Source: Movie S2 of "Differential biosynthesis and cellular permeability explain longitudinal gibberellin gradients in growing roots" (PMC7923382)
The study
The authors combine live imaging of a gibberellin (GA) biosensor, mutants and inducible enzyme lines with mathematical models to ask how GA is distributed along the Arabidopsis thaliana root.

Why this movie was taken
To test whether external pH affects how GA supplied from outside accumulates. A seedling root expressing the nuclear FRET sensor nlsGPS1 grows in a RootChip microfluidic device. Each spot is a segmented nucleus in a 3D confocal view, coloured by emission ratio (blue low, red high; higher ratio means more bioactive GA). The tapered root tip points right, older tissue left. Single panel. Stated schedule: 20 min mock (pH 5.7), 20 min 50 nM GA4 at pH 4.5, 30 min mock, 20 min 50 nM GA4 at pH 5.7, 45 min mock. Solutions take about 10 min to reach the root. Stated interval 5 min over 2 h 15 min; the file has 24 frames, fewer than expected, so exact frame times are unsure. No readable clock or scale bar.

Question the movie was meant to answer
Does the sensor ratio change during the treatments, when, and where along the root?

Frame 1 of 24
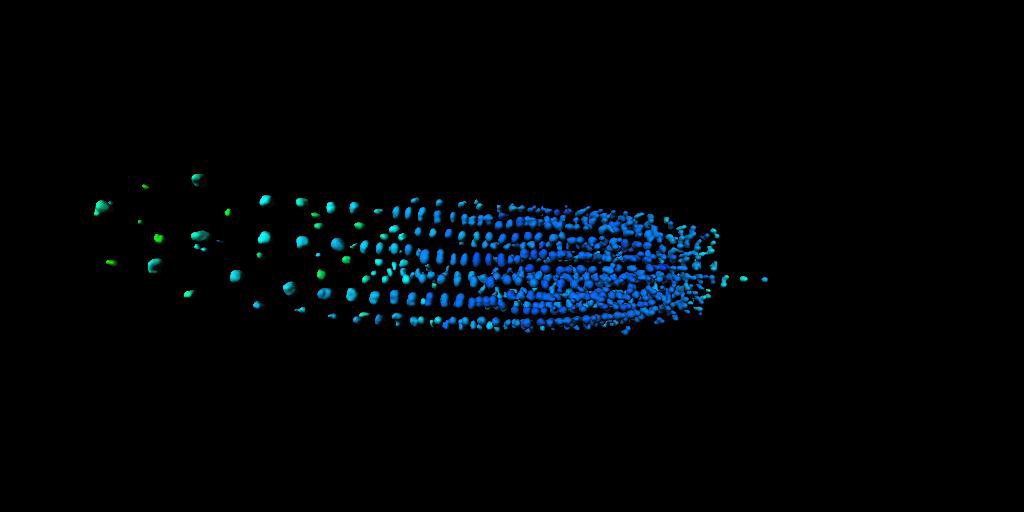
This growing root tip carries its own gibberellin gradient before any hormone is supplied. Small dividing cells, with densely packed nuclei in files, fill the meristem behind the root cap. Shootward, the nuclei spread apart as cells elongate, and many are larger, probably through endoreduplication. In each nucleus, nlsGPS1 changes conformation on binding bioactive GA, raising its FRET ratio. The ratio is low throughout the meristem and climbs to intermediate values in elongating and older cells, matching the gradient known from earlier GPS1 work, where local synthesis, breakdown and transport set GA levels. Some outer cap nuclei also read slightly higher, as do a few beyond the tip, probably in cap cells being shed; weak signal could make those ratios less reliable.

No nuclei show the high end of the scale, as expected for the opening mock period.

The experiment will probe GA entry. GA4 is a weak acid (pKa near 4), so roughly ten times more is protonated and membrane-permeable at pH 4.5 than at 5.7. Inside the near-neutral cytosol it ionises and becomes trapped unless carriers export it. If this route dominates, the acidic pulse should raise the ratio more; whether all zones respond equally depends also on carriers and catabolism.

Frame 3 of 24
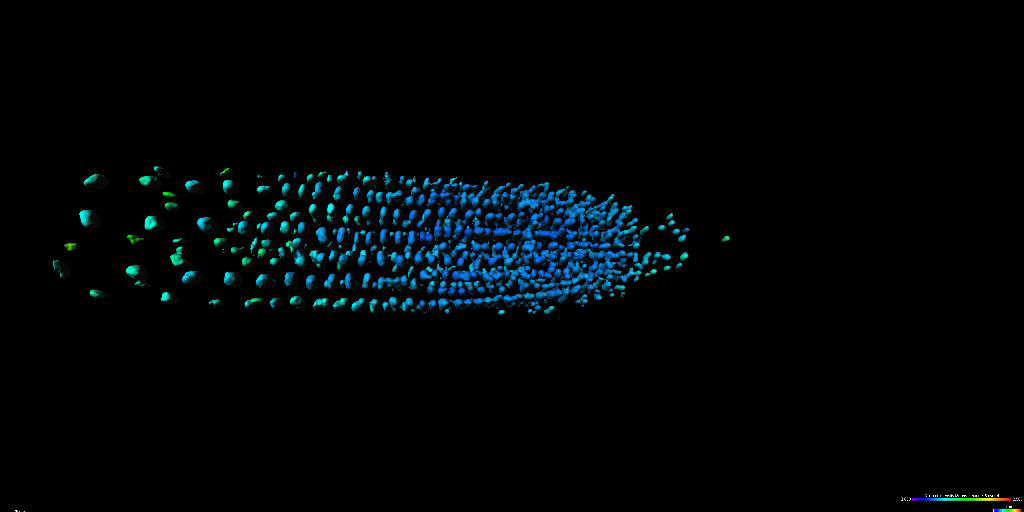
The root still holds its own GA gradient: meristem nuclei keep the lowest ratios, and elongating and older cells read higher. Against that, the meristem and cap have edged up slightly over these frames, most visibly in the outer cap and flanks, while some nuclei along the central files stay lowest. No zone has jumped toward the high end of the scale.

By the stated schedule this should still be mock medium, so the small rise is probably baseline drift. The cells may be adjusting to flow and illumination, or the sensor's two fluorophores may be bleaching unequally. Early GA4 entry through the surface would also favour outer cells, but it should keep climbing, and the missing frames leave the timing uncertain.

More cap nuclei are now resolved ahead of the meristem, which probably reflects changed focus or segmentation, since new cells could not arise this fast. The tip's backward shift is likewise a reframing, as growth would carry it forward.

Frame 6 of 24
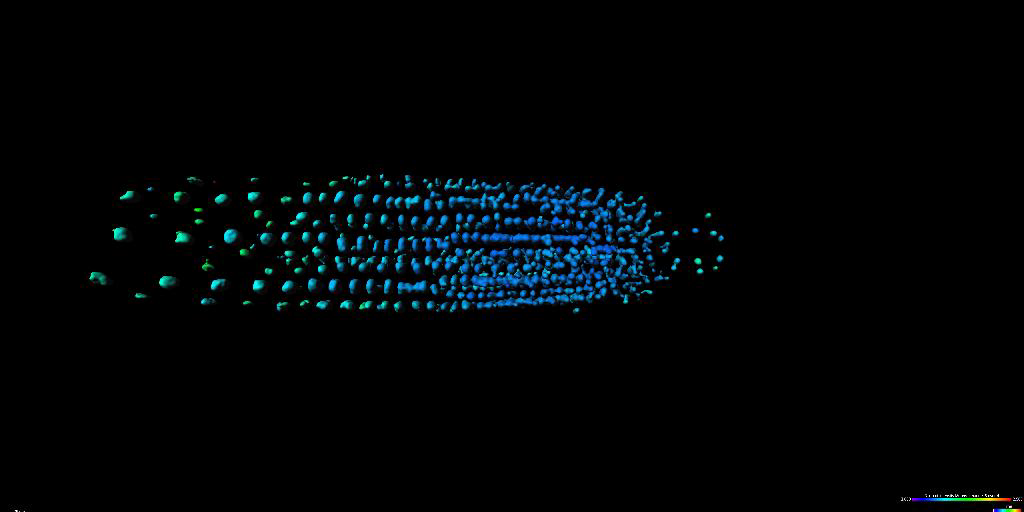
The root has not yet visibly responded to supplied GA4: its meristem keeps the lowest nlsGPS1 ratios, especially in the central files, and no zone jumps. The slight meristem rise noted earlier has not continued, which argues against early GA4 entry there and favours baseline variation.

In the youngest elongating cells, some nuclei followed over these frames edge upward. GA4 reaching these cells first could begin like this, but the change is small and could equally be drift or cells ageing along the native gradient. By the nominal schedule, the acidic solution would be only about to reach the root, so a quiet meristem says nothing yet about permeability.

Elongation cannot be read from these frames. Older nuclei at first move tipward faster than the tip itself, so files seem to shorten by 1-2% per frame; growing cells would not do that, and the root probably tilts in the chamber or the view changes. The last step reverses this as the view changes again. Fewer flank and cap nuclei are resolved now, probably through segmentation or focus, not cell loss.

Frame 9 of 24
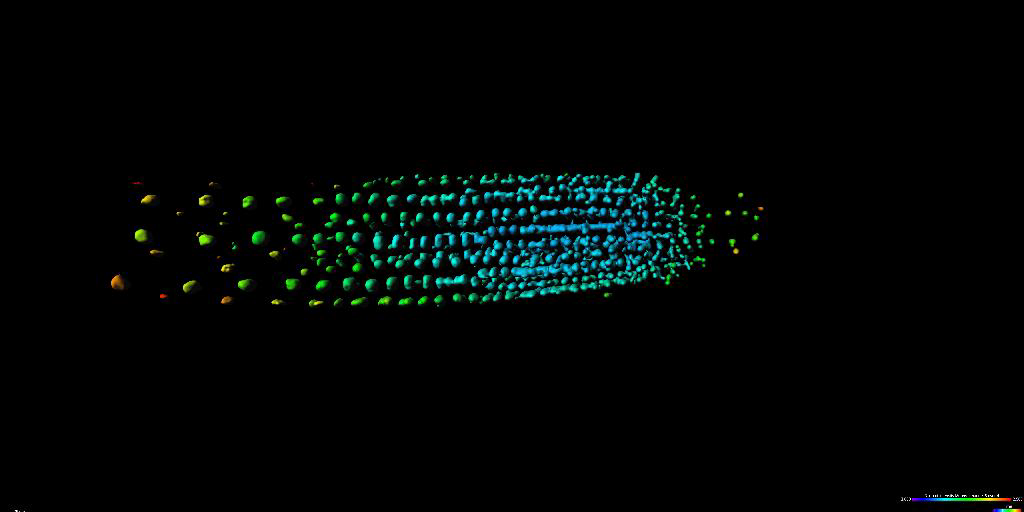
Supplied GA4 is now probably entering the root and accumulating. After little change at first, nlsGPS1 ratios begin rising in elongating cells and the outer cap, then climb sharply in the latest frame, when older nuclei reach the upper part of the scale. This fits acidic GA4 arriving after the delivery lag, although missing frames could exaggerate the final step.

Every zone responds, but unequally. Meristem nuclei rise modestly and central files stay lowest, so GA4 is steepening the native gradient. Outer files and cap lead, consistent with surface entry; the stronger elongation-zone response probably reflects greater uptake or slower breakdown there. Acid trapping is plausible. A pH artefact is unlikely: another root in this study, given pH 4.5 medium without GA4, shows no ratio rise.

Elongating cells also begin to lengthen suddenly. Their nuclei keep constant spacing until the last step, then files stretch by about 3%, most in the elongation zone. The timing with the ratio jump suggests both mark arrival of the acidic solution. Acid loosening of the walls is the likelier cause than GA4, because the acid-only root lengthens abruptly too, and wall acidification is known to promote root growth (PMC13384898).

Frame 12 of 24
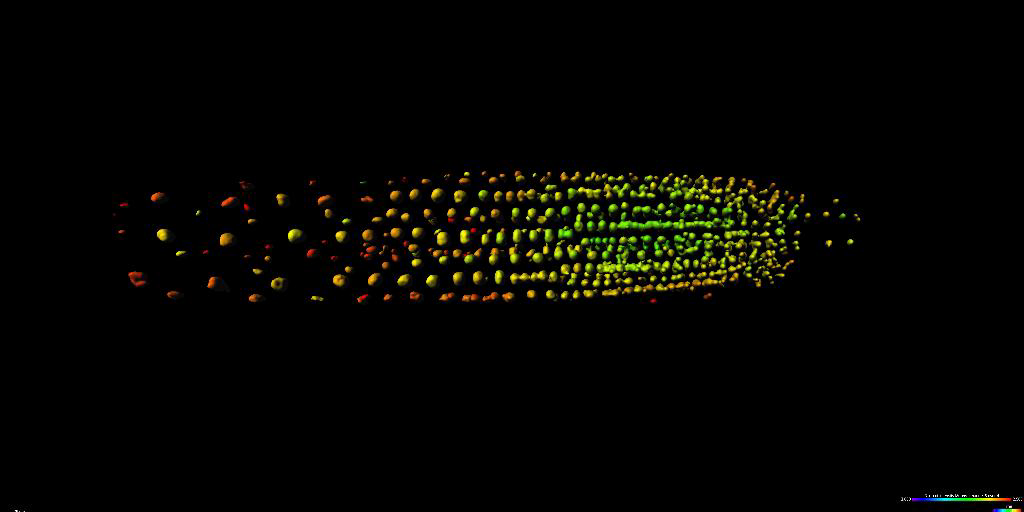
GA4 now accumulates throughout the root, and the meristem, slow at first, is catching up. Its nuclei climb in every frame from low to upper-middle nlsGPS1 ratios, while many of the oldest nuclei jump early and then level off near the top of the scale. The steepening I described earlier was therefore transient: the gradient persists but now looks shallower, although sensor saturation could hide further accumulation in elongating cells.

The rise also has a radial order. Outer files and cap lead, and the central files, probably the stele, follow at lower ratios. This supports entry through the surface followed by inward movement, with each cell layer delaying or degrading some GA4. The meristem is clearly permeable to GA4 under this treatment, so its low native level probably reflects local synthesis and breakdown more than exclusion.

Elongating cells are in a growth burst. Files from the meristem to the elongating cells stretch by about 5% in each of the first two steps and 3% in the last, mostly shootward of the meristem, so the tip races ahead of nearly stationary older nuclei. Acid loosening of the walls probably drives this, since the acid-only root of this study bursts similarly; a GA4 contribution cannot be excluded. Lengthening should dilute GA4, yet ratios rise, so uptake outpaces dilution.

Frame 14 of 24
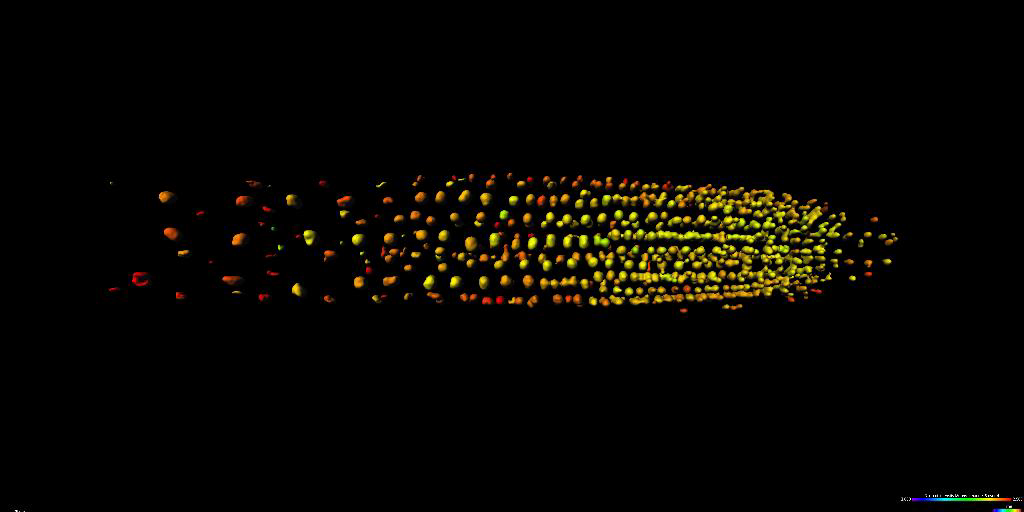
The meristem has nearly caught up with the older tissue, so GA4 has almost erased the root's native lengthwise gradient as the sensor reports it. Central files, the last low region, climb through both steps to upper-middle nlsGPS1 ratios. Outer files and many elongating cells remain slightly higher, and inner nuclei where elongation begins are now among the lowest. Older nuclei change little, though a few still rise, so their plateau is not complete.

By the nominal schedule, mock medium should already have replaced the acidic GA4, yet no zone falls. GA4 held in outer tissues could still be moving inward, trapped as the anion in near-neutral cytosol. Slow GA release by GPS1, known from other work (PMC11449061), could also hide early loss, and the uncertain timing means the wash may only just be arriving. Sensor compression near saturation may exaggerate the flattening.

Elongating cells still lengthen, but the burst is fading: files stretch by about 4% in the first step and under 2% in the second. Washing out the acid would do this, yet the acid-only root of this study also slows while its medium stays acidic, so walls may adapt by themselves.

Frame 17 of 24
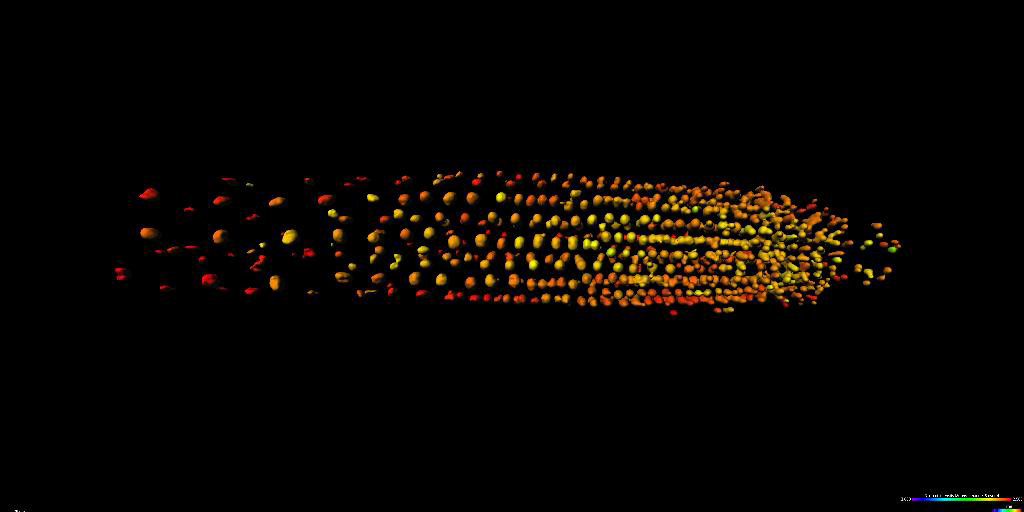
GA4 keeps accumulating in the nuclei, and the rise resumes clearly after little change at first. Most meristem nuclei, already at upper-middle nlsGPS1 ratios, move higher, mainly in the last step. Outer files lead, one flank slightly more, while central files and inner nuclei near the start of elongation lag. This renewed outside-in order could mark arrival of GA4 at pH 5.7, which is nominally due about now, but continued redistribution or delayed sensor response from the acidic pulse could look similar. With no clear fall first, the pulses' contributions overlap, making the pH comparison difficult.

Several older nuclei also climb toward the top of the scale, so their earlier plateau was not full sensor saturation. Some nuclei beyond the tip instead read lower, perhaps because shedding cap cells retain GA4 poorly, though weak signal or different cells being detected could explain this.

Young elongating cells still lengthen, but only by about 0.5-2% per frame, so the growth burst has ended. The resumed ratio rise comes without a new burst so far, as expected if the arriving solution brings GA4 but not acid.

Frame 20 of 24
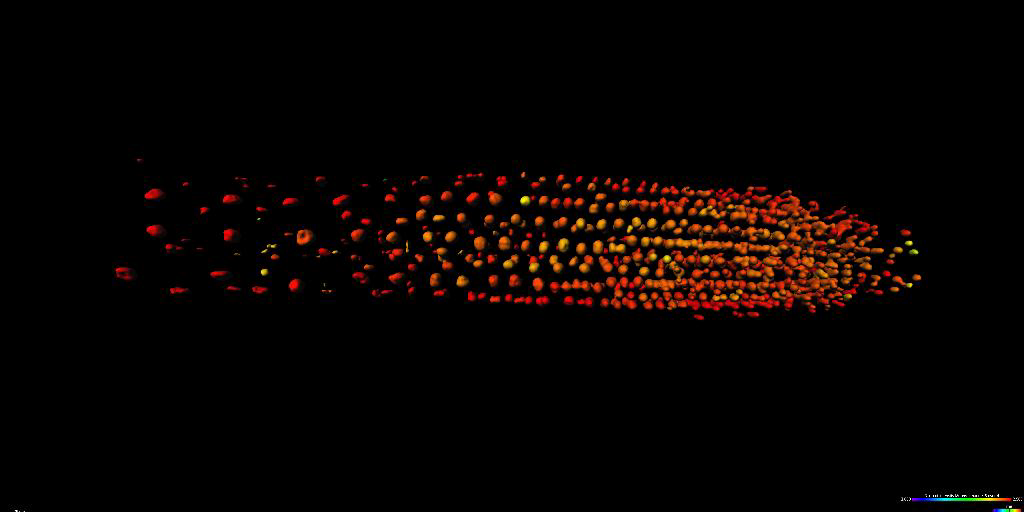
GA4 is now accumulating in essentially every tissue. Meristem nuclei climb at each step, without one sudden jump. Outer files on both flanks reach the top of the nlsGPS1 scale, central files follow to just below it, and inner nuclei near the start of elongation still lag. Because outer nuclei rise along with inner ones, redistribution of a fixed GA4 pool from the surface inward is a weaker explanation. New supply from the pH 5.7 pulse, nominally present now, fits better, though slow sensor response or uneven bleaching could contribute.

Entry at pH 5.7 is supported by this study's reverse-order root, in which GA4 given first at pH 5.7 strongly raises older elongating cells but the meristem only slightly. A small protonated fraction remains at that pH, root proton pumps may keep the walls more acidic than the medium, and importers can carry the anion. Here the high starting level and the scale's ceiling prevent a fair comparison of pulse strengths.

The root grows only slowly: files lengthen by 1-2% in the first two steps, including among older nuclei, then appear to pause as older nuclei briefly outpace the tip. No new growth burst accompanies this rise, unlike the one during the acidic pulse, which further suggests that acid, more than GA4, drove that burst.

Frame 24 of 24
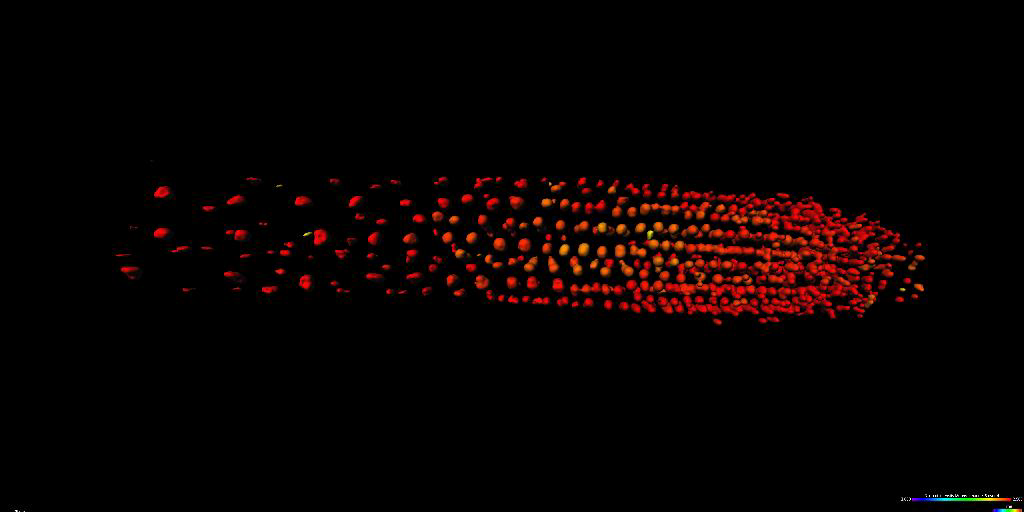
Bioactive GA now fills the root to the sensor's displayed limit, and the native lengthwise gradient is no longer visible. Most meristem and cap nuclei complete their climb to top nlsGPS1 ratios, then hold. That plateau rests on a single step, because frame 23 repeats frame 22 exactly. Central files remain slightly lower, while inner nuclei near the start of elongation are now the clearest low region. Their lag probably reflects slower delivery through surrounding layers, faster GA breakdown, or dilution by earlier growth.

The last rise fits GA4 supplied at pH 5.7, so acidic medium is probably not essential for entry. Nominally, mock medium should be washing the root by now, yet no tissue shows a sustained fall. Trapping of the GA anion or slow sensor release could explain this, and the scale's ceiling could hide early loss.

In this root the pulses cannot be compared fairly, since the second began from a high baseline. The reverse-order root in this study favours greater meristem entry at pH 4.5: there the first pulse, at pH 5.7, barely raises the meristem, and the acidic pulse then lifts it steeply. Elongating cells have nearly stopped lengthening: tip and older nuclei advance together, and spacing changes by no more than about 0.5% per step.

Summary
Uptake, transport, synthesis and breakdown set GA levels in each root cell, and nlsGPS1 reports the bioactive GA reaching its nucleus. At the start the root holds a native gradient, low in the meristem and higher in elongating and older cells, and it changes little through frame 7 (30-35 min; times assume 24 frames at 5 min or spread over 135 min). From frame 8 (35-41 min), nominally during acidic GA4, elongating cells and outer cap rise first. The meristem follows, with its outer files ahead of the central ones, and by frame 14 (65-76 min) the lengthwise gradient is nearly flat. Between frames 8 and 13 elongating cells also burst into growth: files from the meristem into the elongation zone stretch by about 3-5% per frame, then slow below 2%.

A second rise is clear by frame 17 (80-94 min), near the expected arrival of GA4 at pH 5.7, and brings no growth burst. By frame 24 (115-135 min; frame 23 repeats frame 22) most nuclei reach the top of the displayed scale, and inner cells near the start of elongation are the lowest region. No tissue shows a sustained fall during nominal mock periods, and lengthening has nearly stopped.

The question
Yes, the sensor ratio changes, in every zone. Frames 1-7 give the baseline, frames 8-14 show the first rise, and frames 17-22 show the second. Elongating cells and outer tissues lead; central meristem files and inner cells near the start of elongation lag.

This movie alone answers when and where, within uncertain timing, but the pH effect only partly. Meristem nuclei cross about 0.6 of the displayed scale in the first rise and under 0.2 in the second, which starts high and meets the ceiling. The study's other movies help. With the order reversed, GA4 at pH 5.7 raises older cells strongly but the meristem by only about 0.1 of the scale, and GA4 at pH 4.5 then lifts the meristem by about 0.4. Medium at pH 4.5 without GA4 gives no rise. Acidity therefore probably promotes GA4 entry, most visibly in the meristem, and the rise is not a pH artefact. Each movie shows one root, and their scales are assumed equal.

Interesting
1. A growth burst accompanies the acidic pulse. All three movies show one when pH 4.5 medium arrives, including the root given no GA4, and neither pH 5.7 GA4 pulse triggers one. Acid loosening of the walls is the likely cause (wall acidification promotes root growth, PMC13384898). The burst is clear; it also fades while acid persists in the acid-only root, for unknown reasons. Test expansin or proton-pump mutants and graded pH steps.

2. Inner cells near the start of elongation end lower than the meristem, although the meristem began lowest. These cells may degrade GA faster, dilute it by growth or receive it slowly. The pattern is fairly clear; the cause is uncertain, and imaging depth could contribute. Test GA 2-oxidase mutants and optical cross-sections, with a non-binding sensor as control.

3. GA4 accumulation follows an outside-in order, with central files lagging in frames 9-20. Outer layers may delay or consume GA4. The order is moderately certain, since the projected view mixes depths. Test barrier or transporter mutants and cell-layer-specific GA 2-oxidase expression.

4. The signal persists through nominal washout. Cells may trap the GA4 anion, or GPS1 may release it slowly, as its slow off-rate suggests (PMC11449061). The absence of a sustained fall is clear, but saturation may hide early loss. Test a single short pulse with a long wash, the more reversible GPS2 sensor, and mass spectrometry of tissue GA4.

